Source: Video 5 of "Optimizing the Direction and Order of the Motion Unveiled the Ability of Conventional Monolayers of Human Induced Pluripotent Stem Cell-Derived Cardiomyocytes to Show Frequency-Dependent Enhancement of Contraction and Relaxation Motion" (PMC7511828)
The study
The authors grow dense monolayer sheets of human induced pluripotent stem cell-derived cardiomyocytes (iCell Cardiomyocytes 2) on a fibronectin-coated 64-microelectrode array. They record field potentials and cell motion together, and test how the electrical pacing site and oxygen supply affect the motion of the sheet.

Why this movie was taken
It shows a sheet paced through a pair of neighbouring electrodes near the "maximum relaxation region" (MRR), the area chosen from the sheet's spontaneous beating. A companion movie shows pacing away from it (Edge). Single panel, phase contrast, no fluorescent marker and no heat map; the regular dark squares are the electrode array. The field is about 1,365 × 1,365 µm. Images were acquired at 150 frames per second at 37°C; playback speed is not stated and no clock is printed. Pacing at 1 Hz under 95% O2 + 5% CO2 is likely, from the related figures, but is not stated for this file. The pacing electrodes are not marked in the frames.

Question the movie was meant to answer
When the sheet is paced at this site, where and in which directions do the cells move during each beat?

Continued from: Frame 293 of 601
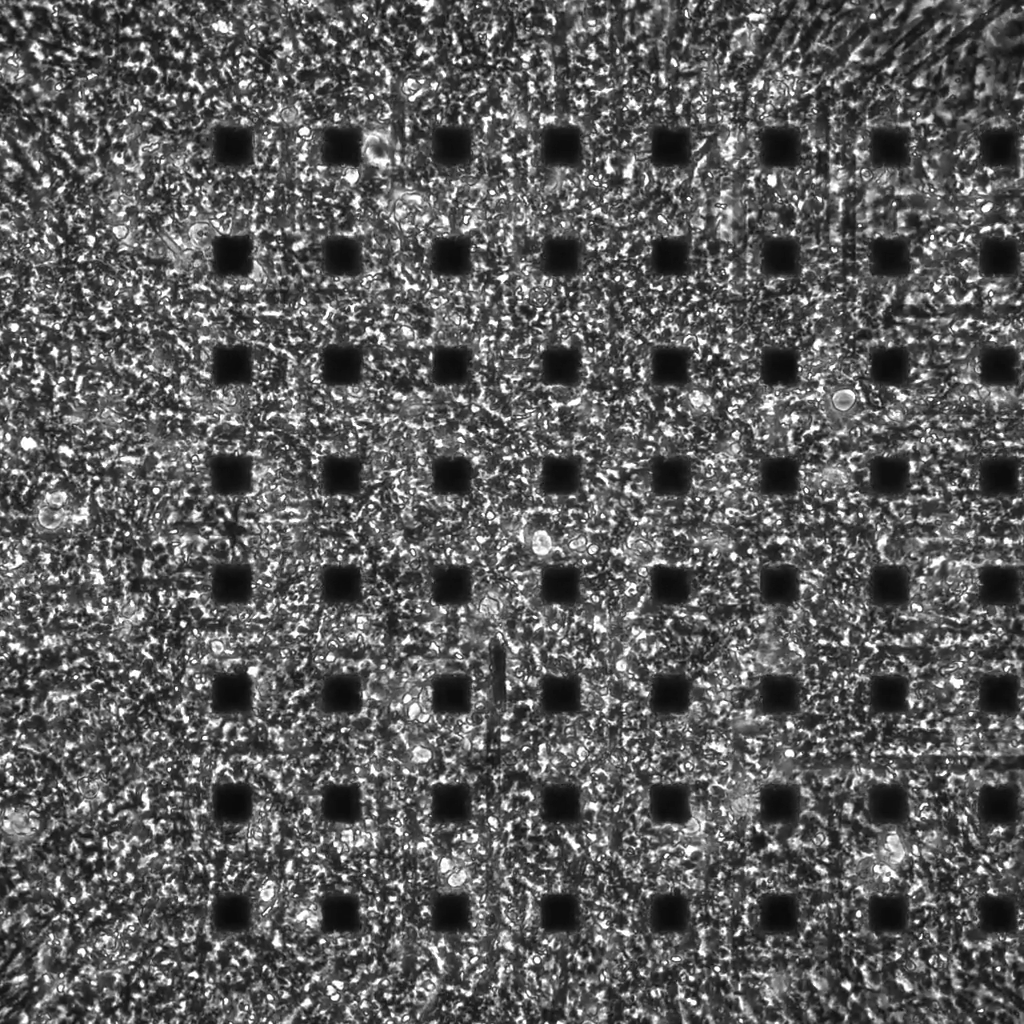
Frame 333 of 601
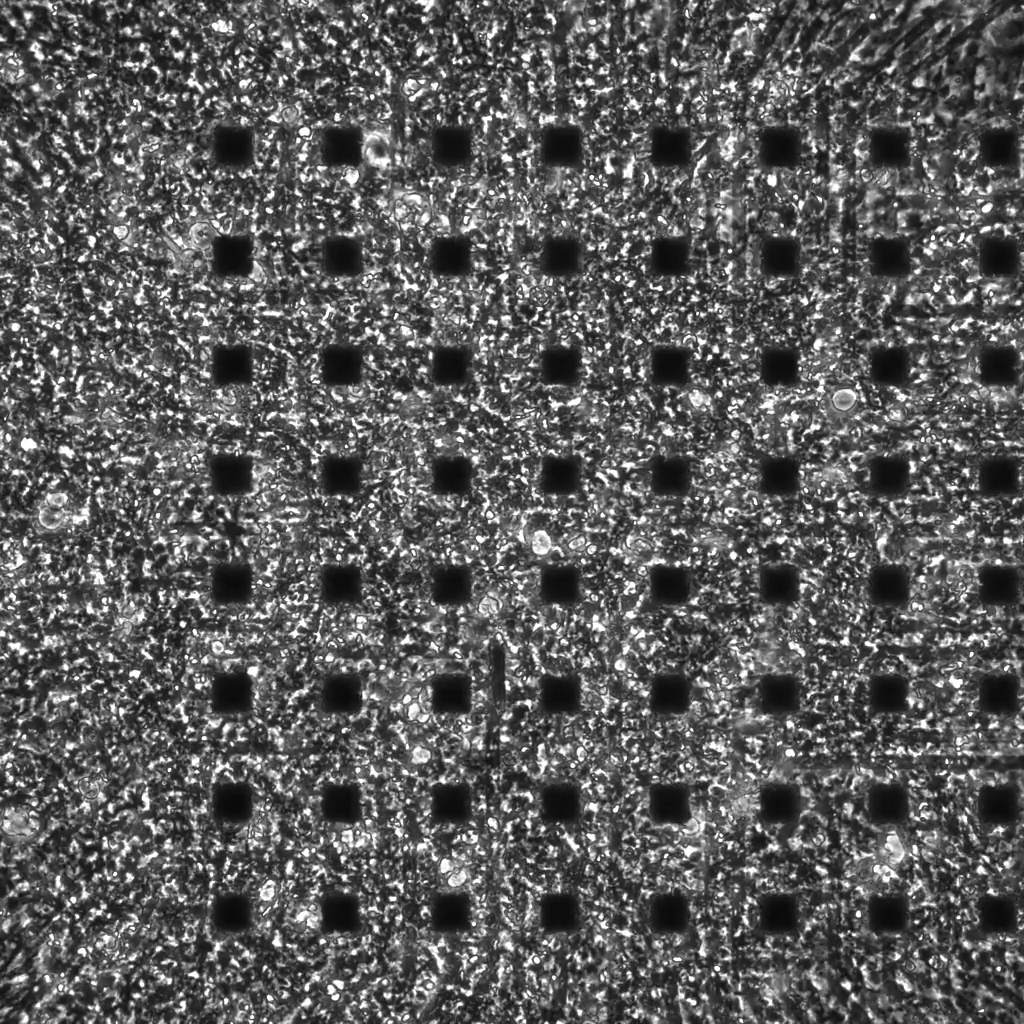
The sheet finishes its relaxation and enters diastole. First the outward swing grows a little: near frame 303 the central and lower tissue lies on average 1–2 µm beyond rest, away from the array-free margin, with left-margin bodies just outside their places. It then returns, and from about frame 321 the whole field is within 0.1 µm of its resting position and stays there.

This late swing comes as overall shortening fades. At frame 303 the central tissue is lengthened on the array-free side and compressed toward the far side, the pattern expected if some cells lose force before others. Once the remaining cross-bridges detach, adhesions and passive elasticity bring everything to one equilibrium. A delayed second activation is less likely, because no new inward gathering accompanies it.

Cytosolic calcium is probably low by frame 333 and the sarcoplasmic reticulum refilling, although neither is visible. Motion has occupied about 80 frames since the onset near frame 241. With a 120-frame cycle, the next contraction is due around frame 361.

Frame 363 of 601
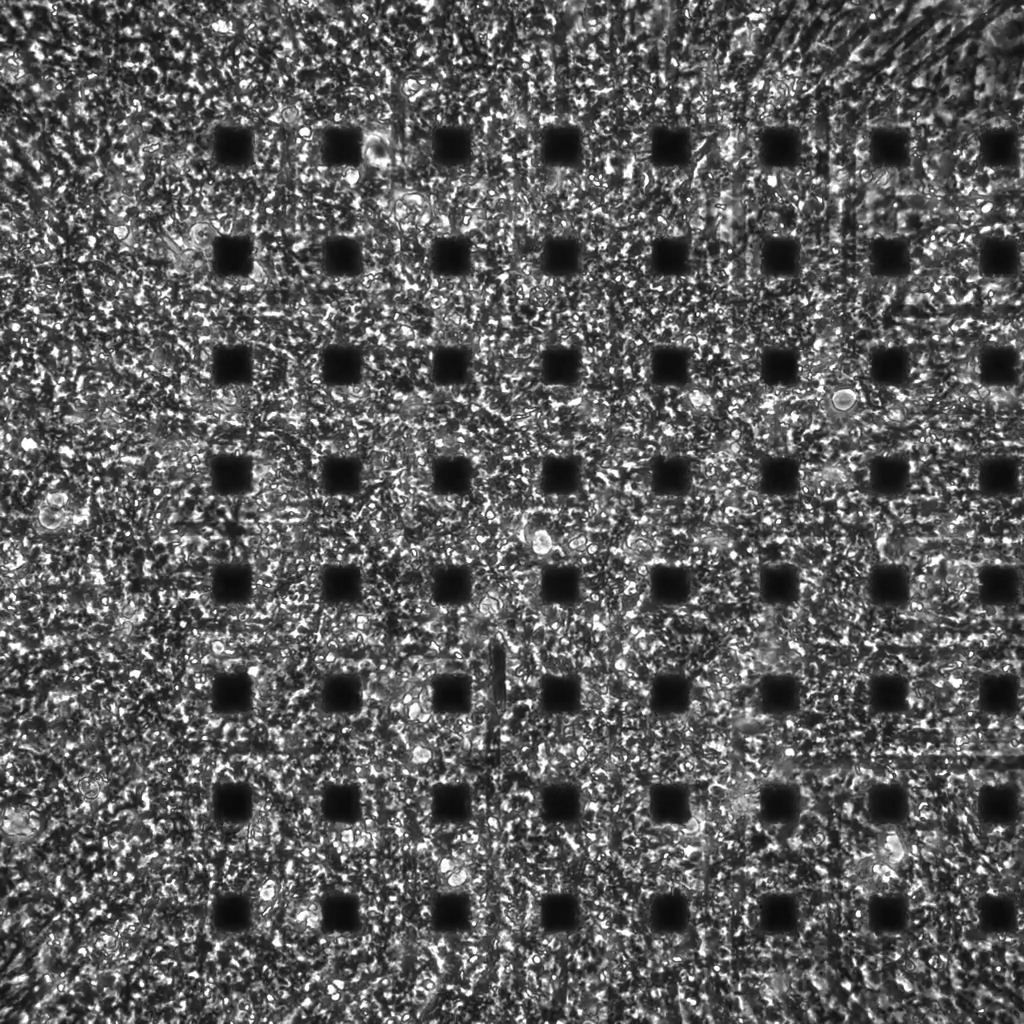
The sheet rests in diastole until about frame 361 and then begins its fourth contraction. Up to that point the cells hold within about 0.1 µm of their places. The absence of creep means elastic recoil is complete and resting tension is balanced by adhesions and neighbours.

At frame 363 the median movement is already 0.4 µm. The bright body at the array's centre has moved about 1 µm away from the array-free margin, far-side cells about 1 µm the other way, and left-margin bodies about 0.4 µm toward the array. The movement is largest in the central tissue and weakest at the field's edges, and it points to the same region near the sixth electrode column as in earlier beats.

The onset comes 120 frames after the previous one, as expected of regular pacing. Calcium has probably risen enough to engage cross-bridges. Central cells lead the movement, which would suit a stimulus near the centre of the array, but they are also the tissue freest to move, so this does not locate the pacing electrodes.

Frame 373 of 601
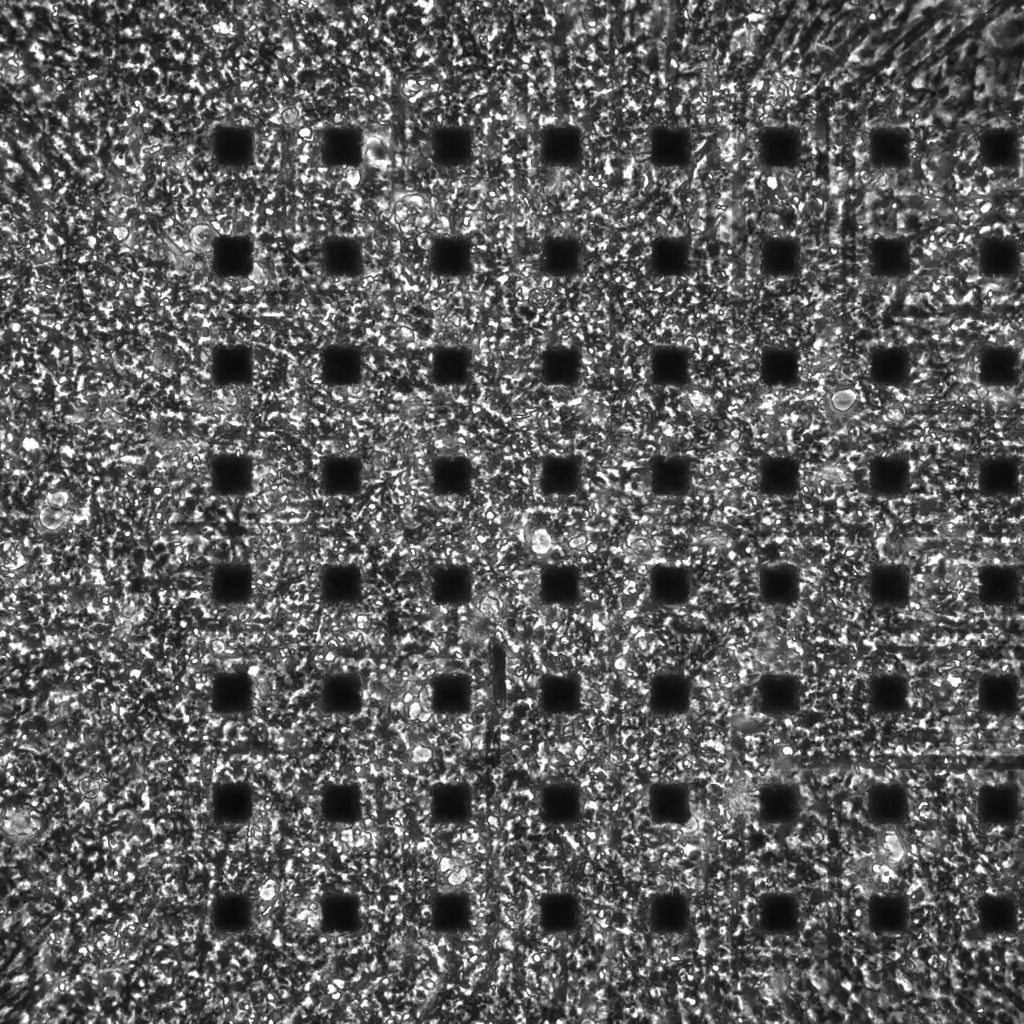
The sheet is in full contraction. In ten frames median displacement rises from 0.4 to 1.5 µm as cells on every side are pulled inward: far-side tissue moves to about 3.4 µm from rest, upper-array cells about 2.6 µm, the left-margin bodies about 1.8 µm toward the array, and the radiating patch about 2 µm. Calcium-activated cross-bridges are probably near their peak force here, although fibronectin holds the sheet to a rigid array and only part of that force becomes movement.

The tissue meets first around the sixth electrode column, and central cells reach about 2.4 µm from rest on the way to it. By frame 373 they have begun to turn back toward the array-free margin, while the surrounding sheet is still fully drawn in. The balance between the two sides is therefore already shifting within the contraction.

The radiating patch moves together with the rest of the lower array, toward the middle. It is a visible landmark in a coupled sheet, not a separate early focus.

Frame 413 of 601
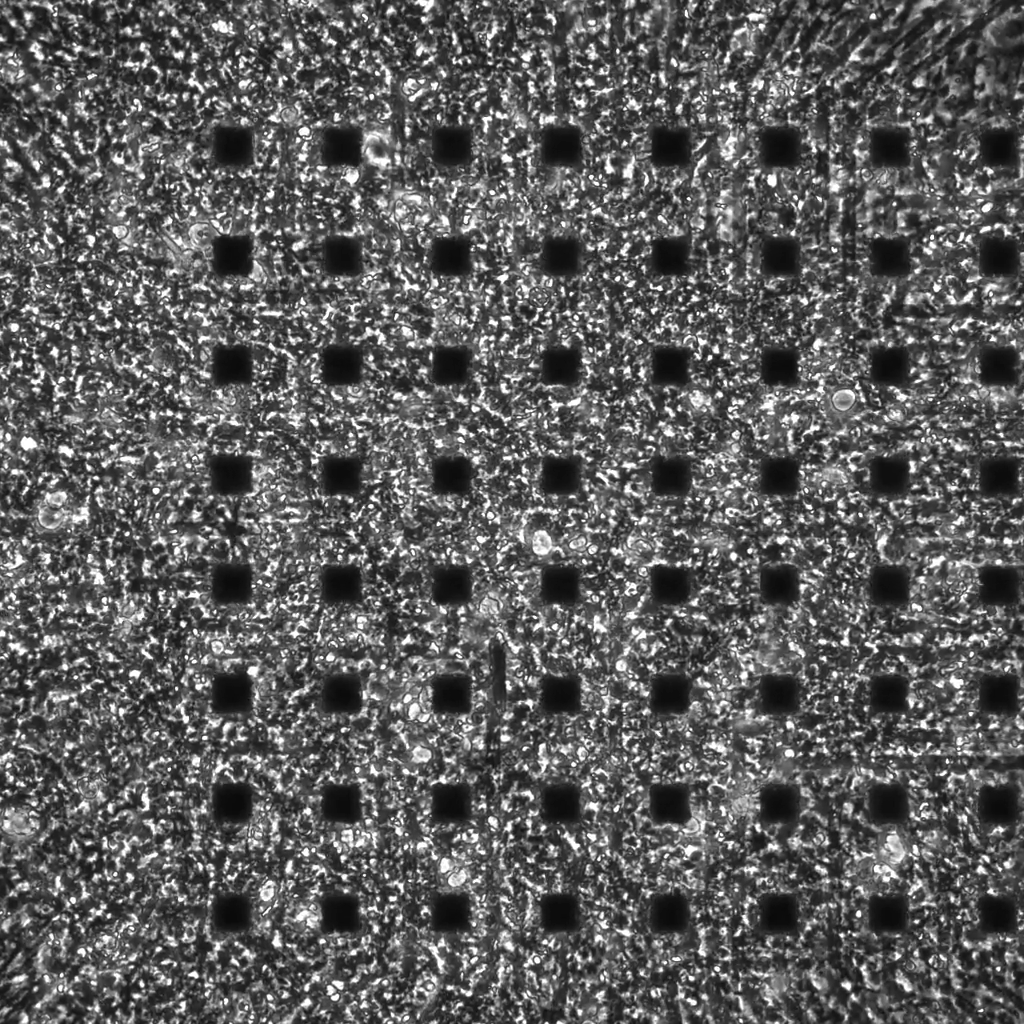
The sheet holds its contraction and then relaxes. Until about frame 391 inward displacement stays near 1.4–1.5 µm while the central cells are dragged toward the array-free margin, as convergence passes from near the sixth electrode column to near the second. From there the tissue recoils outward: by frame 409 the median is below 0.6 µm, upper-array cells have gone back about 2 µm, far-side cells almost 4 µm, and left-margin bodies about 2.3 µm away from the array. Falling calcium and detaching cross-bridges probably drive this, with stretched adhesions and titin supplying the recoil.

At frame 413 the sheet is not at rest. The central tissue is already about 1 µm beyond its resting place, away from the array-free margin, and left-margin bodies lie about 0.5 µm outside theirs, the start of the late outward swing.

Because central cells go out one way, come back through rest, pass it, and return again, their position in a single frame can match diastole while the sheet is contracted. Stillness or contraction has to be judged from many regions together.

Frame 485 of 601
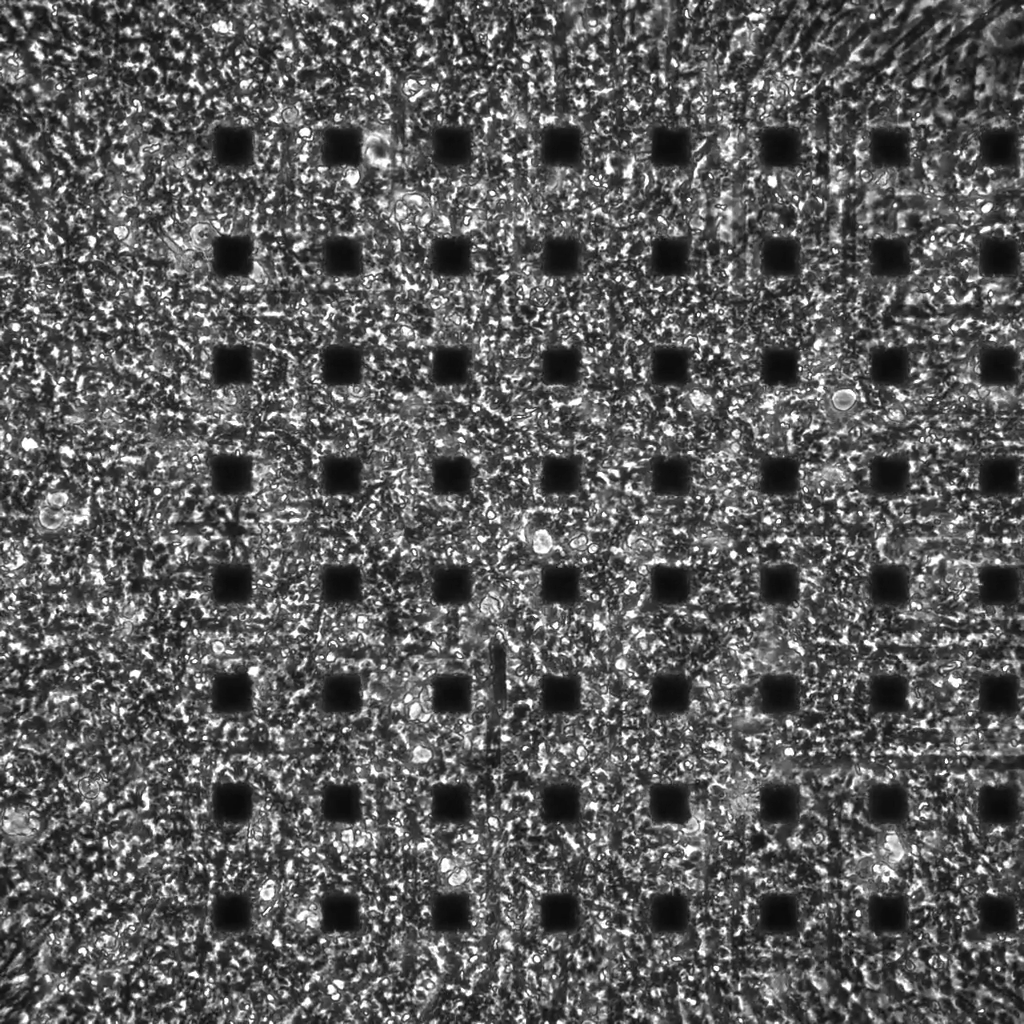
The sheet ends its fourth beat, rests, and starts a fifth. The late outward swing of the central and lower tissue peaks near frame 421, then reverses, and by about frame 441 the cells are within 0.1 µm of their resting places. They hold there for about 40 frames, a third of the cycle. The beat returned every landmark to its starting point, so adhesions and junctions stretched and recovered without slipping.

Contraction resumes at about frame 481, once more 120 frames after the last onset. At frame 485 the median inward displacement is 0.8 µm: the bright body at the array's centre has moved about 2 µm away from the array-free margin, far-side cells about 2 µm toward it, and left-margin bodies about 1 µm toward the array.

No cycle has been missed. Each onset so far is followed by a beat of the same size and pattern, which is what one-to-one capture of the pacing pulse would look like. The pulses themselves are not shown, so capture remains an inference from the regularity.

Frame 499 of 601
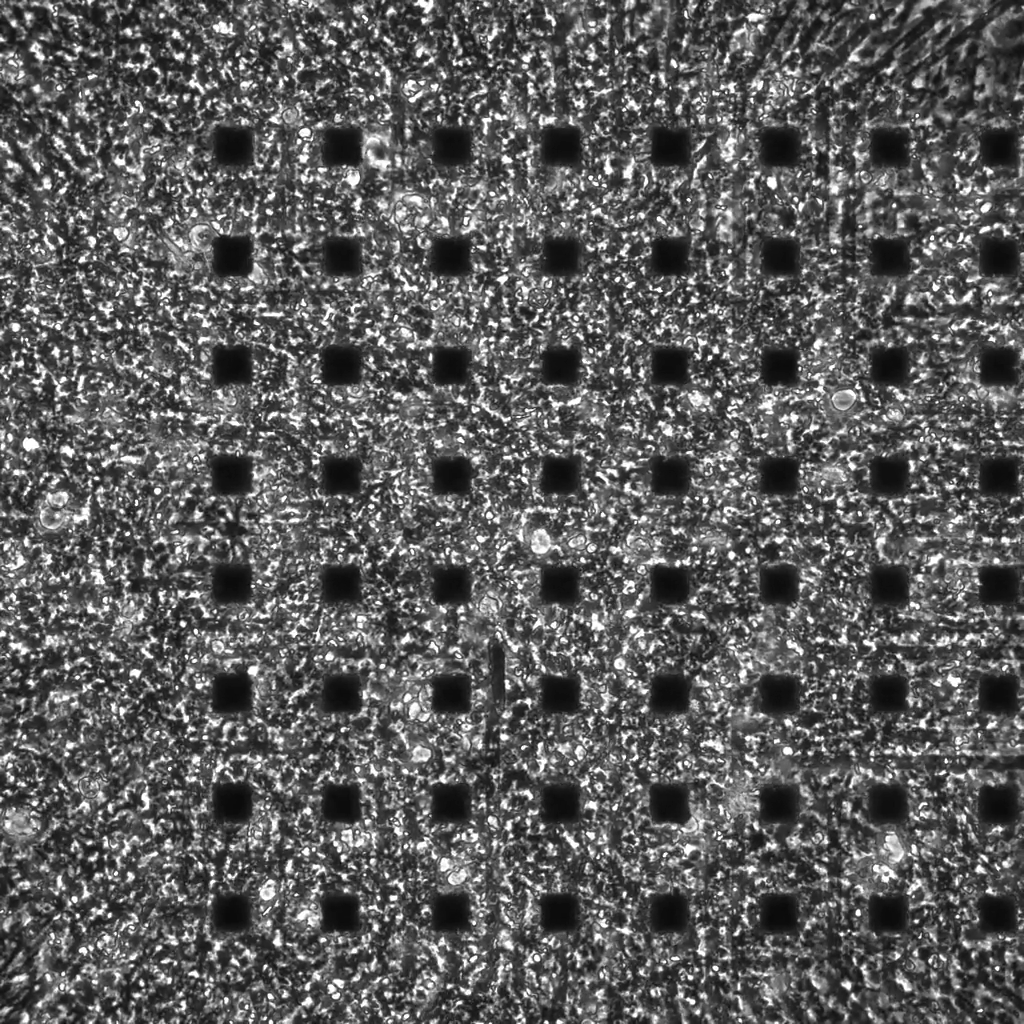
The sheet reaches peak contraction and its centre reverses. Median inward displacement rises from 0.8 µm to 1.5 µm by about frame 495 and is held at frame 499, with far-side cells about 3.3 µm from rest and upper-array cells about 2.6 µm. Calcium-activated force is probably near its maximum, and the whole sheet, including the left-margin and upper-array cells, is drawn inward.

Against this the bright body at the array's centre, the round cells below it and the dark streak move about 1.5–2 µm toward the array-free margin. They were pulled the other way at the start of this beat, so the movement is a change of balance inside an ongoing contraction: the tissue on the array-free side now out-pulls the region near the sixth electrode column. The beat itself began near frame 481.

Which cells hold their force longer remains unseen. The same reversal at the same phase in every beat argues for a stable difference between regions in force, timing or anchorage, and cell-to-cell differences in peak calcium could produce it (modelled in PMC9299844).

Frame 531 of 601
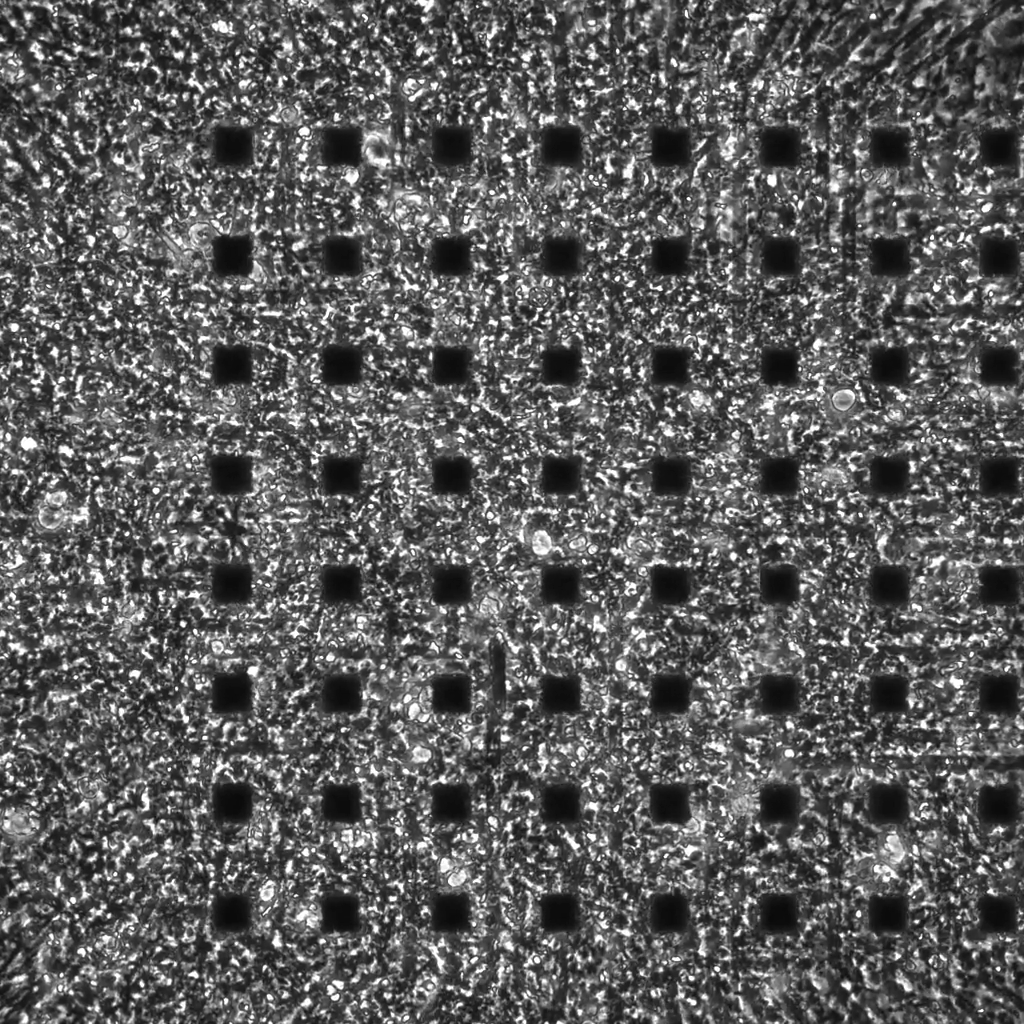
The sheet passes from held contraction to relaxation. Until about frame 511 it stays drawn in, with the central cells carried farther toward the array-free margin. Then all sides move outward: by frame 531 median displacement has fallen from 1.5 to under 0.6 µm, upper-array cells have returned about 2.3 µm, far-side cells about 3.6 µm, and left-margin bodies about 1.9 µm away from the array. The centre returns too and ends slightly past its rest position, away from the array-free margin.

Centre and left margin are now separating, and so are the centre and the upper array, so tissue throughout the sheet is lengthening, not only the part next to the array-free margin. Calcium removal and cross-bridge detachment would release it, with elastic recoil providing the movement.

At frame 531 the late outward swing is beginning, so the beat that began near frame 481 is not over. It follows the same course as the four before it, 120 frames apart, and nothing in the motion suggests alternating strong and weak beats.

